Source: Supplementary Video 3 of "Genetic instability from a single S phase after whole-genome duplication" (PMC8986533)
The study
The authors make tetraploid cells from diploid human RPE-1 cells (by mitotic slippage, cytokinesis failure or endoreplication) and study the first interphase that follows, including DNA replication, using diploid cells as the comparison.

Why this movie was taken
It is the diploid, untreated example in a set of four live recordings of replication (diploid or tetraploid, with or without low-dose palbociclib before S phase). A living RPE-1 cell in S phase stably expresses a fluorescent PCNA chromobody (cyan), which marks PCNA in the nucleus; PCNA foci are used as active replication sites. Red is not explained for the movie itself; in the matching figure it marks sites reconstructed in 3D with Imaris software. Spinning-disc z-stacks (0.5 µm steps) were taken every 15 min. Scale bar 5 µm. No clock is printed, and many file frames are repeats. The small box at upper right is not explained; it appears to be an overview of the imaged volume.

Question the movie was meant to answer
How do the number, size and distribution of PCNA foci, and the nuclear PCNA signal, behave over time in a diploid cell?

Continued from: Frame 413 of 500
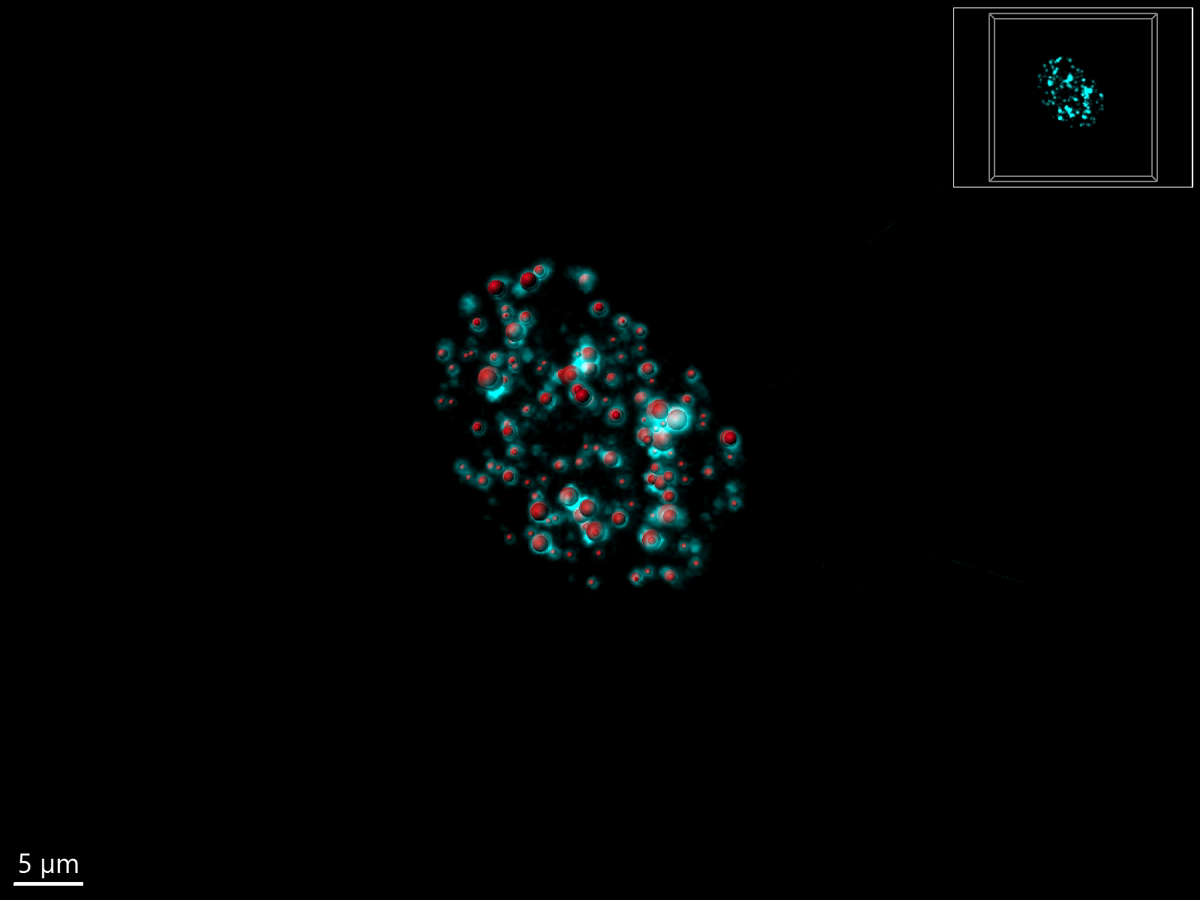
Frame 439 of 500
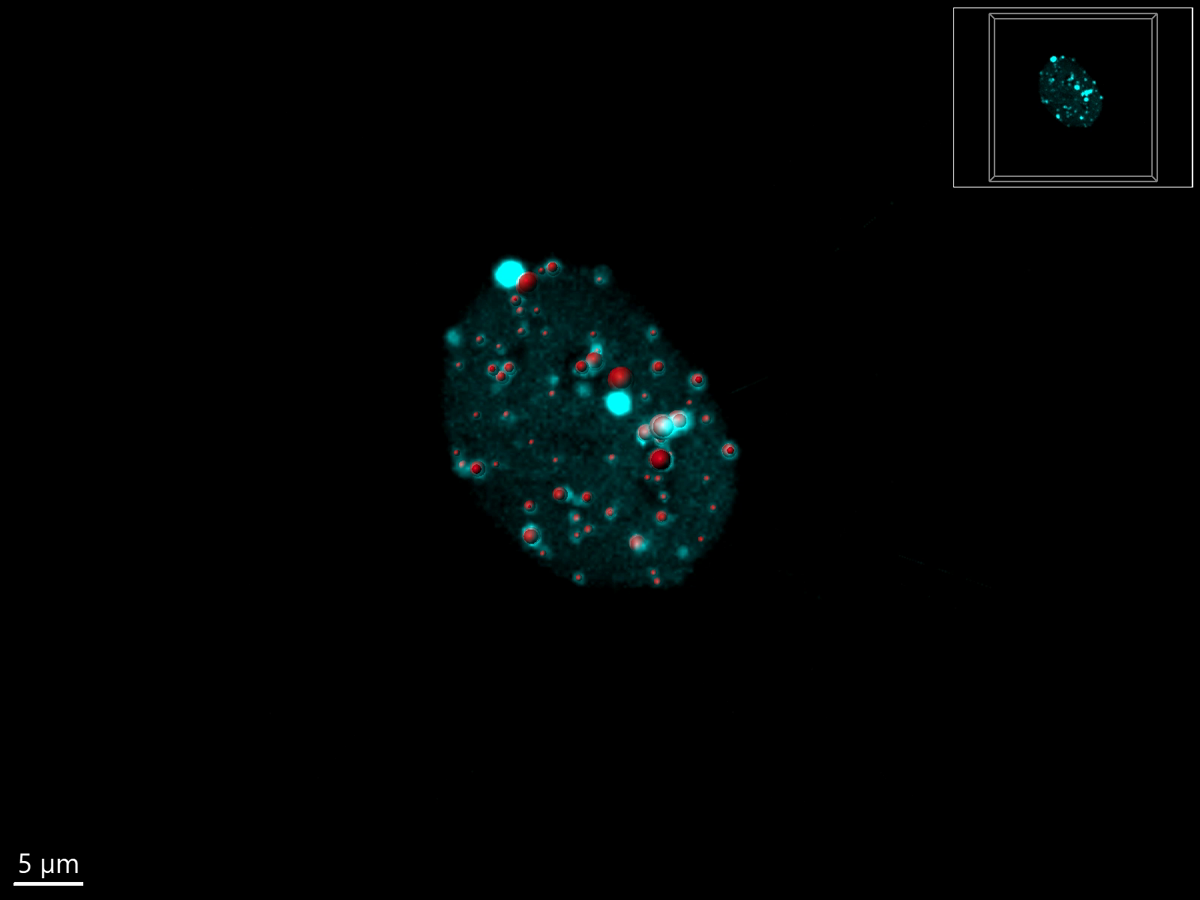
The nucleus is nearing the end of S phase, finishing most replication domains and releasing PCNA back into the nucleoplasm. Over about three time points, marked sites fall by nearly 40%, to about 60, while an even diffuse signal returns and refills the nuclear outline, mostly in the last two time points. Fewer foci with a rising free pool is what clamp unloading should produce (by ATAD5-RFC in other work, PMC9180478). The summed signal also rises by about a fifth, so PCNA that was too dilute to display, or newly made, probably adds to the haze.

Late domains end at different times. The tight cluster between probable nucleoli shrinks to a few small foci and the flank chain loses much of its length, but its brightest part persists. Meanwhile, a pair of interior foci and one at the nuclear edge enlarge to about 1.5-2 µm, probably heterochromatin with many forks still working together. The interior pair swaps which member is marked, so missing markers do not mean missing replication.

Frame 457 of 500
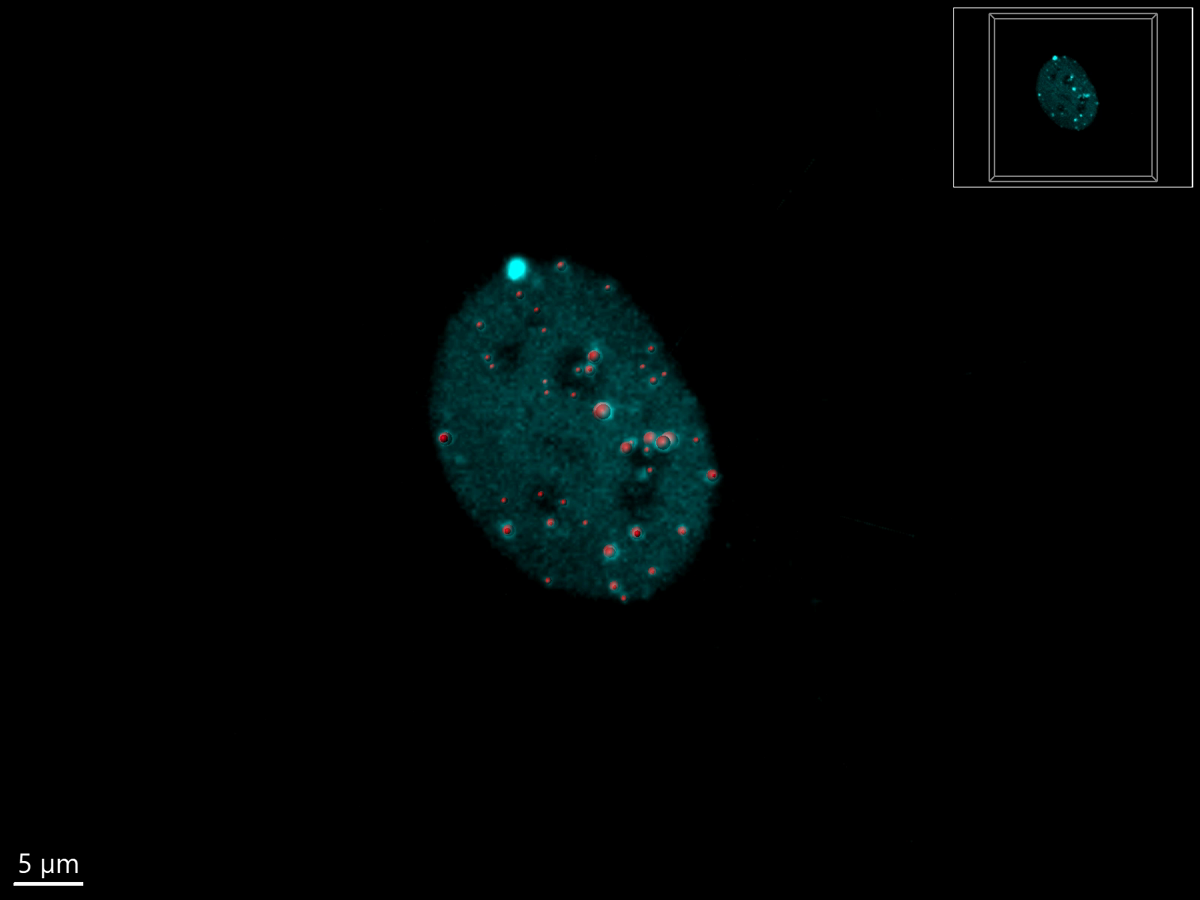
The nucleus is completing its last replication domains and returning PCNA from chromatin to the free pool. Over roughly two time points, marked sites fall from about 60 to 55 and then about 40, and most of the large clusters shrink. Over the same period, diffuse PCNA rises and becomes even, so the PCNA-poor compartments, probably nucleoli, stand out again. Because foci dim while the haze brightens, simple display scaling is now a weaker explanation, and clamp unloading as forks terminate is the likelier one. New PCNA could still add to the haze.

About half of the remaining sites lie close to a probable nucleolus or the nuclear edge, only a little more than those zones' share of the area, so replication is not confined to late-type locations. The flank chain is now short and weaker. The interior pair is down to one focus, which then shrinks to about 1 µm, while the bright edge focus persists but becomes smaller. At the opposite edge, where only a faint patch was visible, a focus of about 0.6 µm brightens, so at least one domain is starting or resuming as others end. These are probably the latest heterochromatic domains, finishing one by one rather than all at once.

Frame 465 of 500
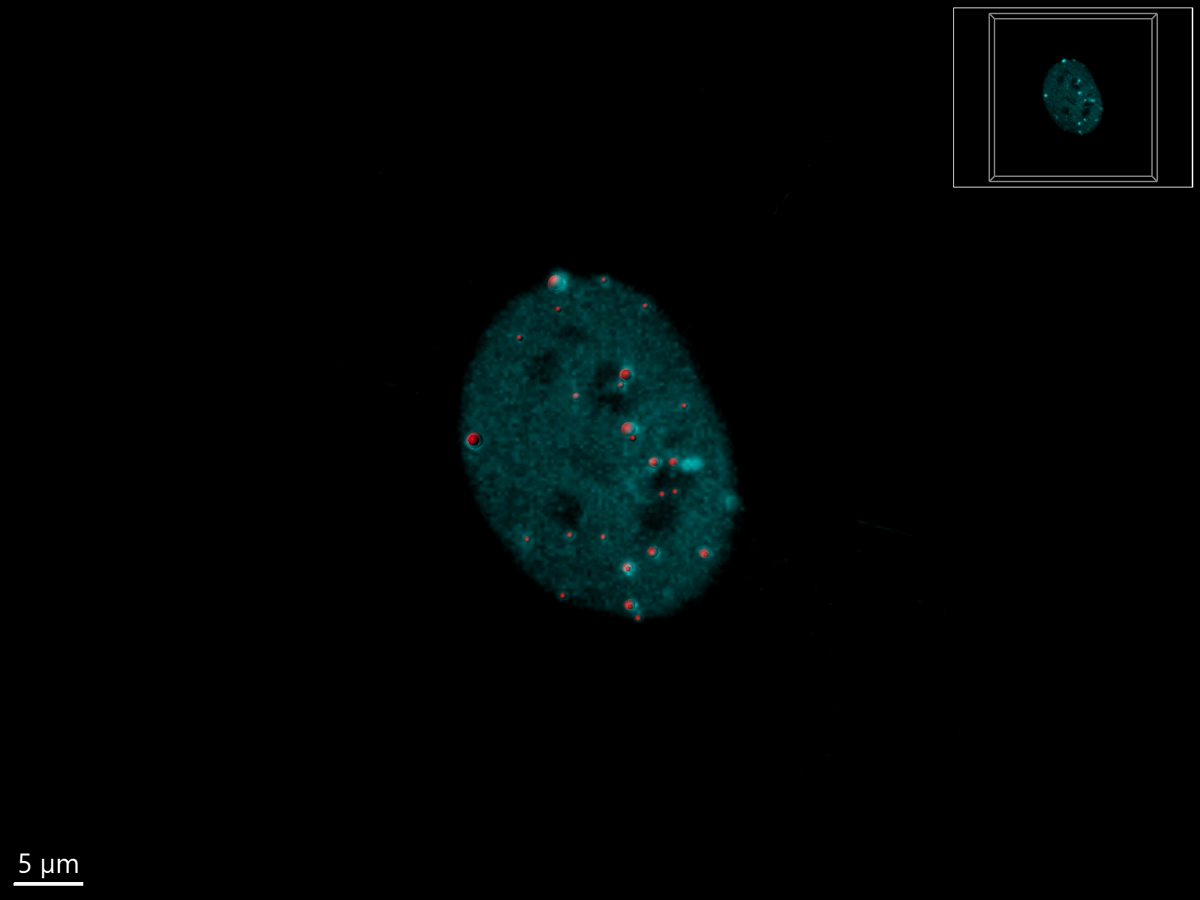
The nucleus is running out of DNA to replicate. Marked PCNA sites fall from about 40 to about 25 within roughly one 15-min time point, and most survivors match earlier foci in position relative to the probable nucleoli and nuclear edge. Few new sites replace those lost, so termination now clearly outpaces new initiation, as expected when few unreplicated domains remain.

Small foci go first, including several around the upper probable nucleoli and most of a small group near the flank. Larger domains wind down more gradually: the flank chain's marked members shrink, though an unmarked elongated PCNA body remains at its end, and one flank-edge focus fades to a dim patch. The focus at the opposite edge persists and looks slightly larger, so the last domains, probably heterochromatin, are still not synchronized.

Diffuse PCNA stays even and changes little, perhaps because these few foci hold only a small share of the total pool.

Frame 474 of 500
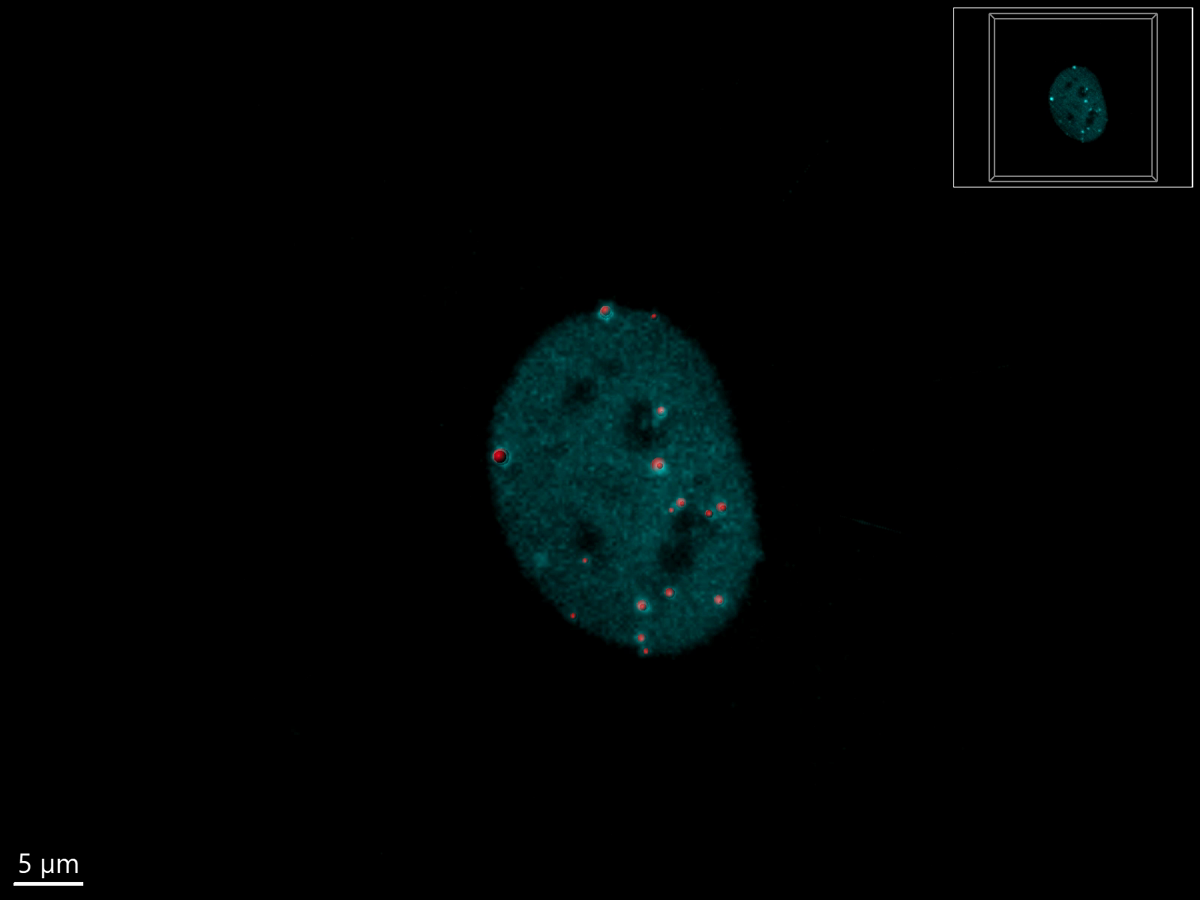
The nucleus is finishing replication domain by domain and has almost no dispersed work left. Marked PCNA sites fall from about 25 to 16 within probably one time point. Eleven sites lose their markers, nearly all small ones, whereas only one small new site appears, beside the flank chain. That focus could be a late-firing cluster or part of its neighbour newly resolved. Loss of an unmarked haze patch is not implied everywhere: one site near the edge still leaves a dim blur, so some remnants may simply be below threshold.

Most larger foci keep their places as the nucleus shifts about 3 µm and rotates slightly, so they are probably the same heterochromatic domains still replicating. The focus at the upper nuclear edge shrinks, while the opposite edge focus and a central one persist. The elongated unmarked body at the chain's end is now a small marked focus, consistent with termination there, though its earlier flat brightness may have exaggerated its size.

Diffuse PCNA stays even, and remaining foci show that S phase is not over.

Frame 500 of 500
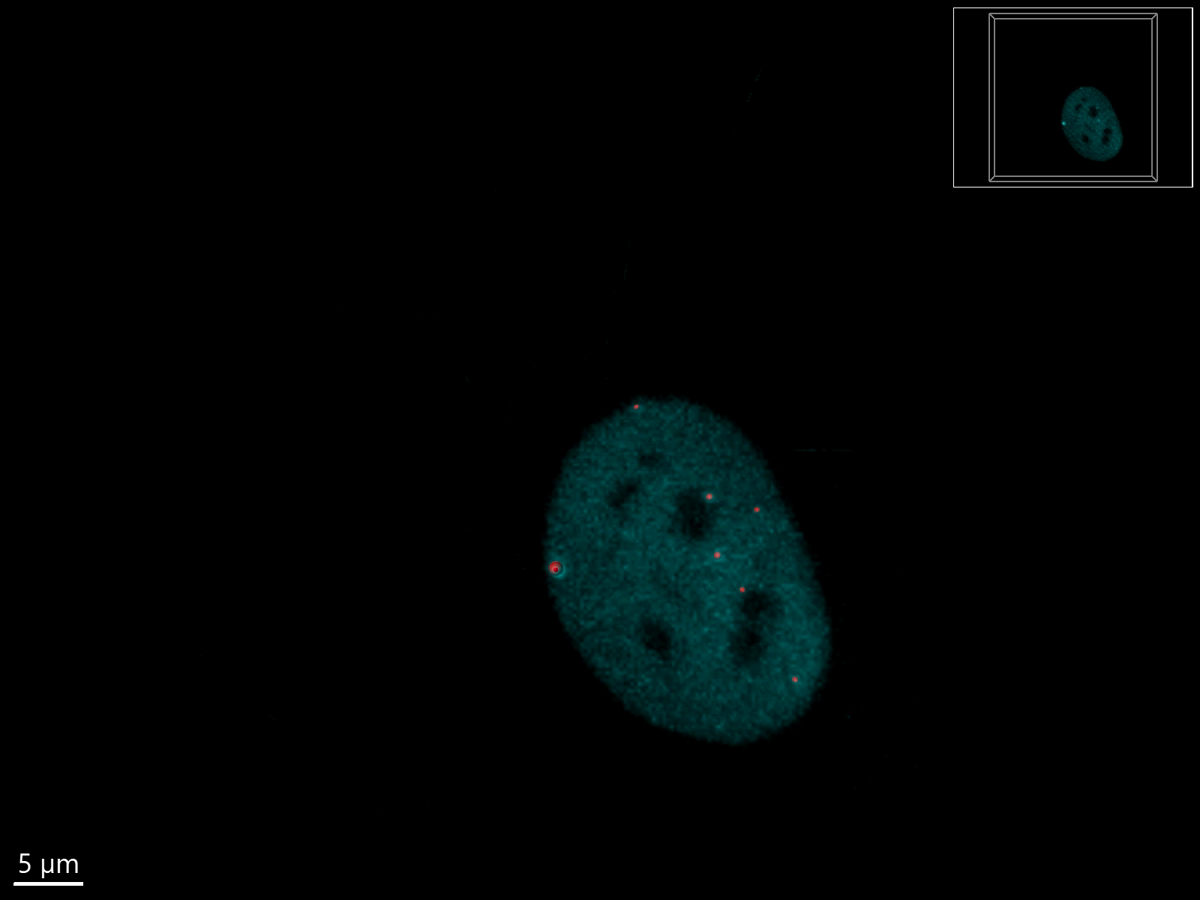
The nucleus has nearly completed replication, with PCNA left at only a handful of domains and the rest spread evenly through the nucleoplasm. Over about three time points, marked sites fall from 16 to seven. The decline pauses midway at about 12, counting two clear PCNA foci that briefly lack markers, then resumes as most of the small group at the lower end disappears. The flank chain loses nearly all its members.

The last domains fade in place: the central, upper-edge and nucleolus-adjacent foci shrink to points, while the opposite edge focus stays largest and shrinks only late. That focus became prominent only about five time points ago, so it is probably late-starting heterochromatin; slow forks could prolong it too. One small isolated site away from the main earlier foci could be late firing or noise.

Across the movie, this diploid nucleus shows orderly replication lasting about ten hours: sites rise to about 160, enlarge, then disappear as diffuse PCNA returns. The final haze is several times brighter than the signal at the start, so PCNA has probably accumulated as well as been released. Because foci remain, the movie ends before a demonstrated S/G2 transition.

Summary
PCNA clamps are loaded at replication forks and unloaded as domains finish, so the chromobody shows replication moving through this nucleus. The file holds 58 time points, so the movie spans roughly 14 h and sustained marked replication about 10 h.

PCNA is weak and mottled at frame 1, becoming fuller and more even by frame 72, in late G1 or near G1/S. Marked sites reach about ten by frame 142 and just over fifty small ones by frame 212, probably as successive origins fire. Around frames 250-320 the count stays near 90-130 while foci enlarge, consistent with mid S, then climbs to a plateau of about 150-160 (frames 352-395). Frame 395 combines many sites with large foci and little PCNA between them. Sites then fall to just under 100 (frame 413), 60 (439), 40 (457), 16 (474) and seven (500), while PCNA spreads evenly again. Replication is almost finished, but G2 is not shown.

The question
In this diploid cell, focus number rises gradually, peaks near 160 and falls to seven. Foci start small and scattered (0.4 µm or less at frame 212), then become larger and more clustered, the biggest at about 1.5-2 µm (352-439), mainly in the interior. About half to two thirds of the survivors lie near the nuclear edge or a probable nucleolus (457-500), against roughly 40% expected from area alone, so the late bias is modest. The summed nuclear PCNA signal about triples between frame 142 and the end. It thins between foci at mid-to-late S, then returns as an even haze several times brighter than the signal before S. The display threshold probably exaggerates this, but endogenous PCNA in RPE-1 cells also rises gradually to a plateau of about twofold (PMC5464964). The nucleus gains about a third in projected area over the same time.

The movie answers clearly for the order of changes in number, size and distribution, but only partly for absolute counts and total PCNA. Small crowded foci may be missed, some bright bodies lack markers (395, 439, 457), and the display threshold affects intensity. One cell cannot show variation or establish the tetraploid difference.

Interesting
1. PCNA nearly vanishes between foci around frames 378-413, then refills the nucleus from about 430 to 457. Forks may draw down most of the free pool, leaving little reserve. The other three recordings show the same emptying and refilling, so a one-off display change is unlikely, but how empty the pool really becomes is uncertain. Unscaled intensities, FRAP and modest PCNA depletion or overexpression would test it.

2. A flank cluster is present from about frame 282, extends into a chain and is short and weak by 457, over four hours later. It may be one heterochromatic territory replicating in succession. I am fairly confident that it persists, but not of its identity. The inactive X replicates near-synchronously in about 80 minutes in mouse cells (PMC11514477), so it is not an obvious match. Imaging PCNA live, then fixing the same cell for XIST RNA FISH, H3K27me3 and satellite FISH, would identify it.

3. One focus at the nuclear edge becomes prominent only around frame 457, when most others are ending, and is the largest at frame 500. It may be a lamina-associated domain that starts very late, has few origins or has slow forks. I am fairly sure of its late appearance and persistence, but unsure why. Imaging sister cells would show whether it recurs; lamin and repeat labelling plus DNA combing at the identified locus would test the cause.

